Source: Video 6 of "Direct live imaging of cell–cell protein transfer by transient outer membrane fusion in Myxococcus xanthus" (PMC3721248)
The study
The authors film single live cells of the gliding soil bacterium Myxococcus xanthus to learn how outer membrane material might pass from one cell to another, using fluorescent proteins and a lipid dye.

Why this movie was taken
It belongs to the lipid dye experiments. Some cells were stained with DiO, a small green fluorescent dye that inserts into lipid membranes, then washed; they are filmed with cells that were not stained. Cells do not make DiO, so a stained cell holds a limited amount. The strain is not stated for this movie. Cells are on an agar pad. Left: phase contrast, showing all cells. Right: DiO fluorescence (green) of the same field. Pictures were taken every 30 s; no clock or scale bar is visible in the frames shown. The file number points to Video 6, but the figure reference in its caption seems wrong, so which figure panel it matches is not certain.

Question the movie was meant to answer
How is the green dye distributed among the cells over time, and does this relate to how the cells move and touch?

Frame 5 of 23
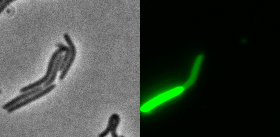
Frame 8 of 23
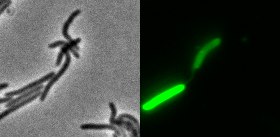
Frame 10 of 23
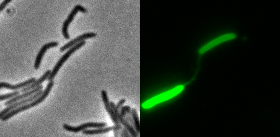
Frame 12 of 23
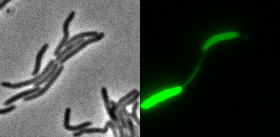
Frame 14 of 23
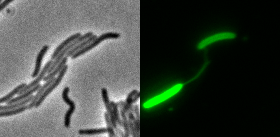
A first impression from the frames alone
DiO thread is drawn out from the site of earlier transfer and lengthens without fading. Seen: the cell touching the donor's pole brightens first (frames 1 to 5). When the pair separates, a thread spans the same site, reaches about a cell length and becomes easier to see as it extends. It kinks and curves as cells pass. Known: bilayer under tension can be pulled into tubes, and outer membrane (OM) exchange in this species needs contact and TraA/TraB. Inference: the partners' outer membranes were joined, and lipid is fed into a tube as they part. This would be direct evidence for fusion-type contact rather than vesicle hand-off. A slime trail carrying dye, or a tube that existed before transfer, is not excluded.

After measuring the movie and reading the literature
Dyed thread links two separating bacteria
As one dye-filled bacterium and the neighbour it stained move apart, a thin dyed thread lengthens between them without fading and later breaks; the original paper already shows this pair and explains the thread as drawn-out outer membrane.

Some tests this finding needs cannot be run here: no movie shows a tra mutant, the bridging thread was not bleached, and nothing in this movie labels slime or protein. One test came out against: the recipient brightens as fast after the thread breaks as before (5.5 against 6.5 per min).

What is seen, in 1 pair of cells: a Myxococcus donor and the neighbour it stained part at frame 8, and a thin dyed thread spans the gap. It lengthens from 19 to 50 px by frame 11 and 54 px by frame 13, somewhat more than a cell length. It does not fade. Its contrast is about 21, then 45 from frame 12, far above background. It reaches both cells through frame 14 and is in pieces by frame 20.

The brightening is not along the whole thread. The donor side more than doubles while the recipient-end third stays at 19-26, and two strands lie there at frame 16. A fold or second strand would do this, so it does not show lipid being fed in. Frames 1-4 are copies, so the early brightening is a single step. The recipient was then flat through frame 9, although the thread was already there.

The best explanation is an outer-membrane tube drawn from the contact. The paper supports this with other cells: tubes carry the outer- but not the inner-membrane marker, are about 51 nm wide, occur without pili, and regain dye after bleaching when joined to one cell. That the membranes were fused is inferred. A slime trail is less likely: the thread later moves sideways by about 4 px per frame, but it was nearly still in frames 9-12. A tube present before transfer is not excluded.

Links appear in 2 of 3 other movies. Only Video 4 shows lengthening, and there the thread fades slightly. Video 5 has a short link; Video 3 has none, with cells in contact.

The source paper reports this pair in Figure 4D-E and the text, with the same explanation. In Figure 4E the recipient falls after rupture; in the file it rises. Images were equalized, so I would not build on this without original data. The observation is real; the reading is partly supported and already published.

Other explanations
1) Dyed slime or OM trail left by a glider, about 7%. For: OM tubes and vesicles are left in slime (Figure 5); dyed debris is carried about in frames 14-23. The lateral test is mixed: the middle of the thread hardly moved in frames 9-12 (0.1-1.0 px per frame), then moved 3.7-4.8 px in frames 13, 15, 16 and 17, with drift under 1 px. So it is not fixed to the agar later, but early stillness does not exclude a trail. Against: joined to both bodies through frame 14.
2) A tube or vesicle chain that existed before transfer, about 7%. Donor glare hides frames 1-7, so not excluded. Vesicle chains linking M. xanthus cells are described.
3) Edge of a faintly stained cell or scattered light, about 2%. The thread runs beside cells in phase, but is 3-3.5 px wide and later comes loose. Width is at the optical limit, so it does not measure the tube.
4) Saturation or display scaling, about 1%: background stable at 2.7-4.0 and thread unsaturated.

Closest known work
Nearest: PMC3721248, the source (opened): same pair, same thread, same explanation. Left as new: only details, namely the thread's length and brightness over time, not plotted in the figures opened, and the mismatch after rupture.
PMC3325183 (opened, passages): lipid dye exchange needs TraAB, contact and motility; fusion and lateral diffusion proposed; no thread in the passages read.
PMC12045341 (opened, passages): supports diffusion of cargo between touching cells and notes OM bulges on TraAB over-expression; also finds a water layer and repulsion between touching OMs that obstruct fusion; no drawn thread in the passages read.
PMC5562445 (opened, passages): model of transient OM fusion that ends when cells part.
PMC4158809 (opened, passages): M. xanthus vesicle chains and tubes, not tied to transfer.
PMC4011004 and PMC4234120: not in the open collection. Whether tubes form without TraA was not checked.

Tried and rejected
Repeated frames, saturation, background and drift checked. First segmentation lost the recipient in frames 16-23, so its late values were discarded and redone. The 5 px gap in frames 1-7 of a check was a mask effect and is withdrawn. Video 5 profiles in checks include the white arrowhead (values near 249) and follow the recipient's body, so they are not used as thread measurements; Video 5 rests on the picture. Uniform brightening of the thread was tested by thirds and rejected. A common linear gain as cause of the mismatch with Figure 4E does not fit easily, since donor scattered light falls from 32 to about 30 while the recipient rises, but the donor is saturated, so this is indirect. Path tracing after frame 16 jumps between fragments; rupture in frames 17-20 is by eye.

